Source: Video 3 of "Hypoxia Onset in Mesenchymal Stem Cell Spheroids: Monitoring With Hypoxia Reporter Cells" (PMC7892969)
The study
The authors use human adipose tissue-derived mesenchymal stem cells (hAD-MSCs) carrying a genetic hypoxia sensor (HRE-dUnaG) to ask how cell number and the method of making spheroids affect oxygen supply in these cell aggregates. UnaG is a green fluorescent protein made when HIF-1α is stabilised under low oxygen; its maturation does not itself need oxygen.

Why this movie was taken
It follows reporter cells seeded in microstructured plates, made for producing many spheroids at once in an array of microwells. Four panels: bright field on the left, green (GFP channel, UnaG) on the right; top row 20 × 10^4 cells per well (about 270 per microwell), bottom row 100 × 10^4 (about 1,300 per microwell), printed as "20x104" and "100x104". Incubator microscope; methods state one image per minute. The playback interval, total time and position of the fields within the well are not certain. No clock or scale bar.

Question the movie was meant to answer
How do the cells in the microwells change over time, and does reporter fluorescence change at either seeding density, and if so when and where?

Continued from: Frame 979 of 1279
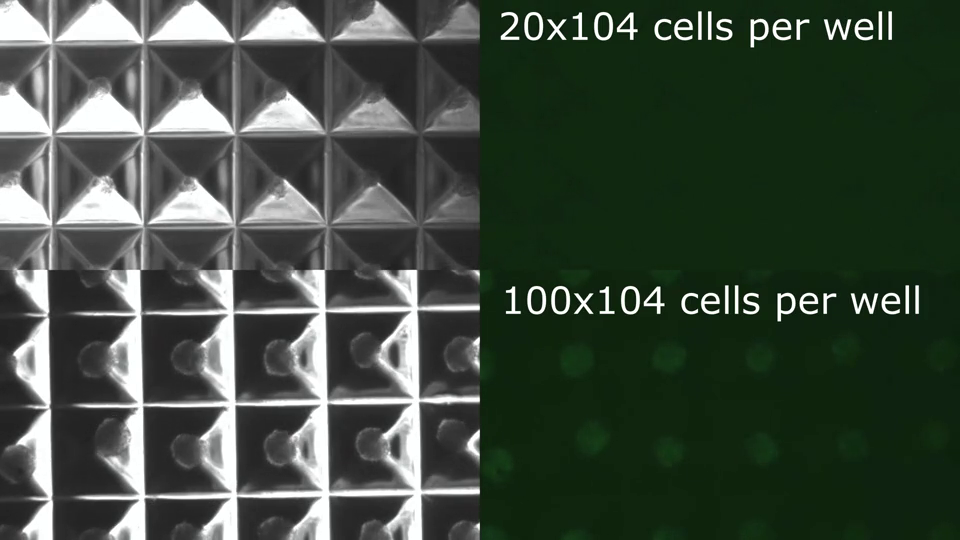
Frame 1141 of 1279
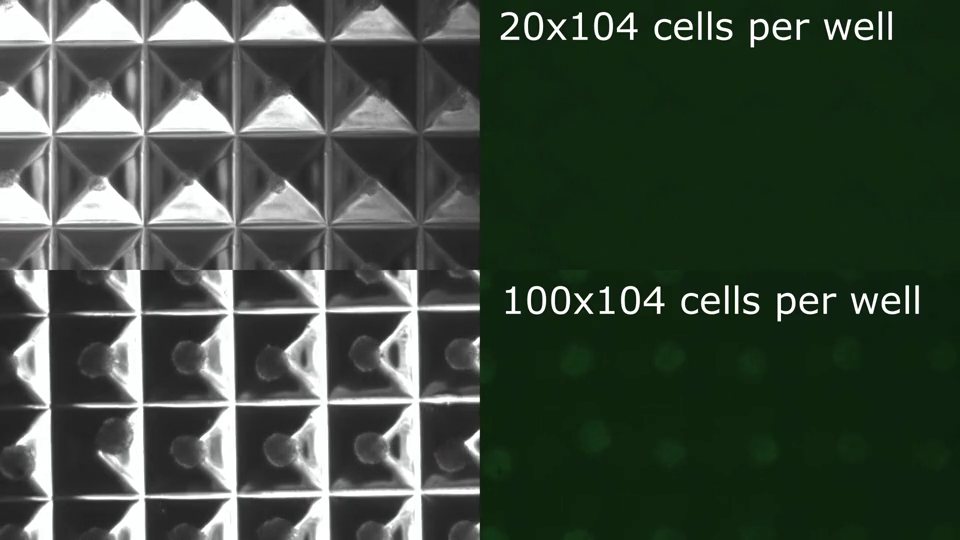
The dense spheroids have finished most of their compaction and now mainly move as loose, bonded bodies, while their hypoxia response clearly declines. Diameters barely change. One spheroid midway along the upper row rolls off its tip partway through the interval and stays displaced. The one at the edge of the field, displaced earlier, crosses its pit to lie on the other side of the tip, and a neighbour in the lower row rides up the wall and returns. None sheds visible cells, and the unsynchronised moves again favour weak wall grip with local traction or fluid motion. The large aggregate off its tip looks somewhat rounder, so tension is probably still reshaping it.

UnaG follows the displaced spheroids but loses about a quarter of its contrast on average, in nearly every pit. Reporter loss now probably exceeds synthesis, through eased oxygen demand, HIF feedback or reduced protein production; bleaching or cells leaving focus could contribute, so reoxygenation is not shown.

At the lower density, most knobs remain compact near their tips, while one mass near the edge of the field stays out on the wall and becomes drawn out for a time. UnaG there is still at background.

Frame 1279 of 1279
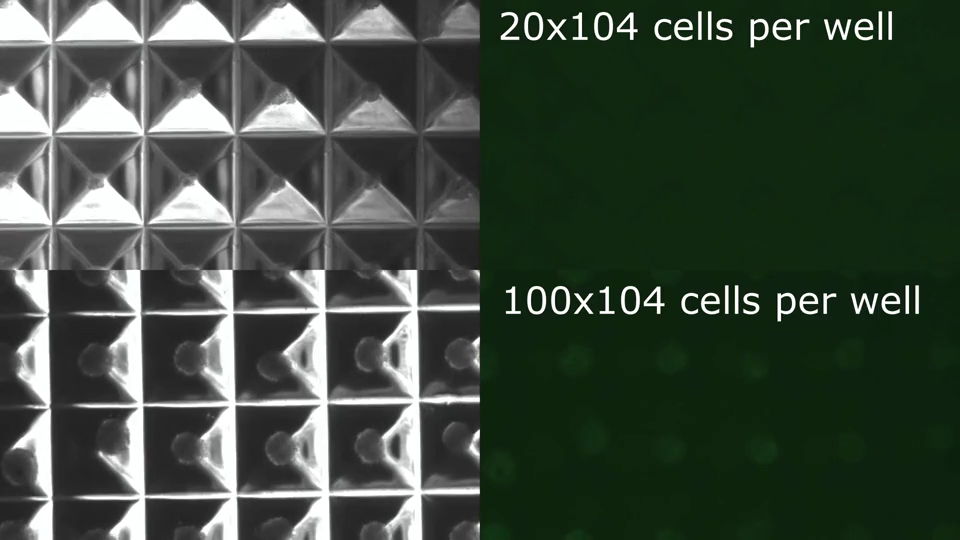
The dense spheroids end the recording as stable, compact bodies while their UnaG signal declines further. Their diameters hardly change in most pits, so cortical tension and the resistance of packed cells are probably near balance. The large off-tip aggregate turns and looks narrower by the end, so its apparent rounding earlier may have been partly a change of view. The spheroid at the edge of the field swings back across its pit, and the displaced one in the upper row shifts slightly, both still intact.

UnaG fades gradually over most dense spheroids, to about 40% below its peak, but remains above background. Because most diameters hold, dispersal of cells does not explain the loss. Reporter synthesis has probably fallen below turnover, perhaps as respiration slows or cells adapt metabolically; the surrounding background in the dense well dims a little too, so bleaching or defocus could contribute, and recovery of oxygen is not shown.

At the lower density, small knobs turn or shift at their tips without detectable UnaG. Overall, reporter appeared only in the larger aggregates, as they consolidated, then rose, levelled and partly faded. This supports cell number as a determinant of hypoxia, although undetected low oxygen in the small groups remains possible.

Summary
These mesenchymal stem cells settle into microwells, bond and contract into spheroids, whose oxygen supply depends on diffusion balanced against respiration. When oxygen runs short, stabilised HIF-1α drives UnaG. Times assume one frame per minute, which is uncertain: the printed clock of the companion incubator movie advances about two minutes per frame, so the hours here could be up to twice as long.

At the higher density, cells stayed loose for about the first half hour. Their layer began leaving the upper walls by frame 55 (about 1 h), withdrew as a sheet by frame 214 (3.5 h) and formed cohesive masses by frame 331 (5.5 h). Rounded aggregates were present by frame 493 (8 h), and compaction had slowed by frame 817 (13.5 h), probably as actomyosin tension met the resistance of packed cells. UnaG emerged from about frame 250 (4 h), was faint at 331, clear at 493, stronger at 655 (11 h), peaked near frame 900 (15 h) and ended about 40% below its peak at 1279 (21 h).

At the lower density, cells formed small compact knobs by frame 493 without detectable UnaG.

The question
Cells at both densities aggregated at the pit tips, but reporter fluorescence changed only at about 1,300 cells per microwell. UnaG appeared over the cell masses from about frame 250, rose to a plateau by about 800, peaked near 900 and declined to 1279; the lower density stayed at background throughout. The movie answers when and at which density clearly. It answers where only partly: signal lies over whole aggregates and travels with them (by frame 817), but blur hides any core. It supports cell number as the cause without proving low oxygen, and cannot say which cell number: the denser well holds five times more cells per pit and also per well, sharing one medium. In the companion movie, single spheroids of 10,000 and 30,000 cells show no reporter overlay while 75,000 do, which favours collective oxygen use here, though plate and display settings differ. Oxygen is not measured, weak signal from small knobs could be missed, and there is no normoxic or reporter-free control.

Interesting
First, UnaG peaks and then fades while most spheroid diameters hold. Respiration may fall, or HIF feedback may lower HIF-1α: in other cells, prolyl hydroxylase feedback limits HIF-1α to pulses of hours under continuous hypoxia (PMC3937633). In the companion movie the 75,000-cell spheroid's overlay also fades, while larger ones keep glowing, so bleaching alone is less likely. The fading is fairly certain, its cause is not. Oxygen microsensors, HIF-1α staining and reduced illumination would test this.

Second, dense masses glow before they are compact. Crowding in the pit or in the well, rather than tight packing, may be enough to start hypoxia. I am fairly sure, because reporter lag places the oxygen drop earlier still. Blocking contraction with blebbistatin at the same cell number should leave UnaG if so, provided respiration is unaffected; filling only some pits with 1,300 cells would separate pit from well.

Third, single dense spheroids leave their tips intact at different times, one went up the wall and back (before frame 817), and a few low-density masses also moved onto the wall. Surface cells may pull on the wall, or local flow may push. The movement is clear, the mechanism a guess. Non-adhesive coating, integrin blocking and tracer beads would separate these.

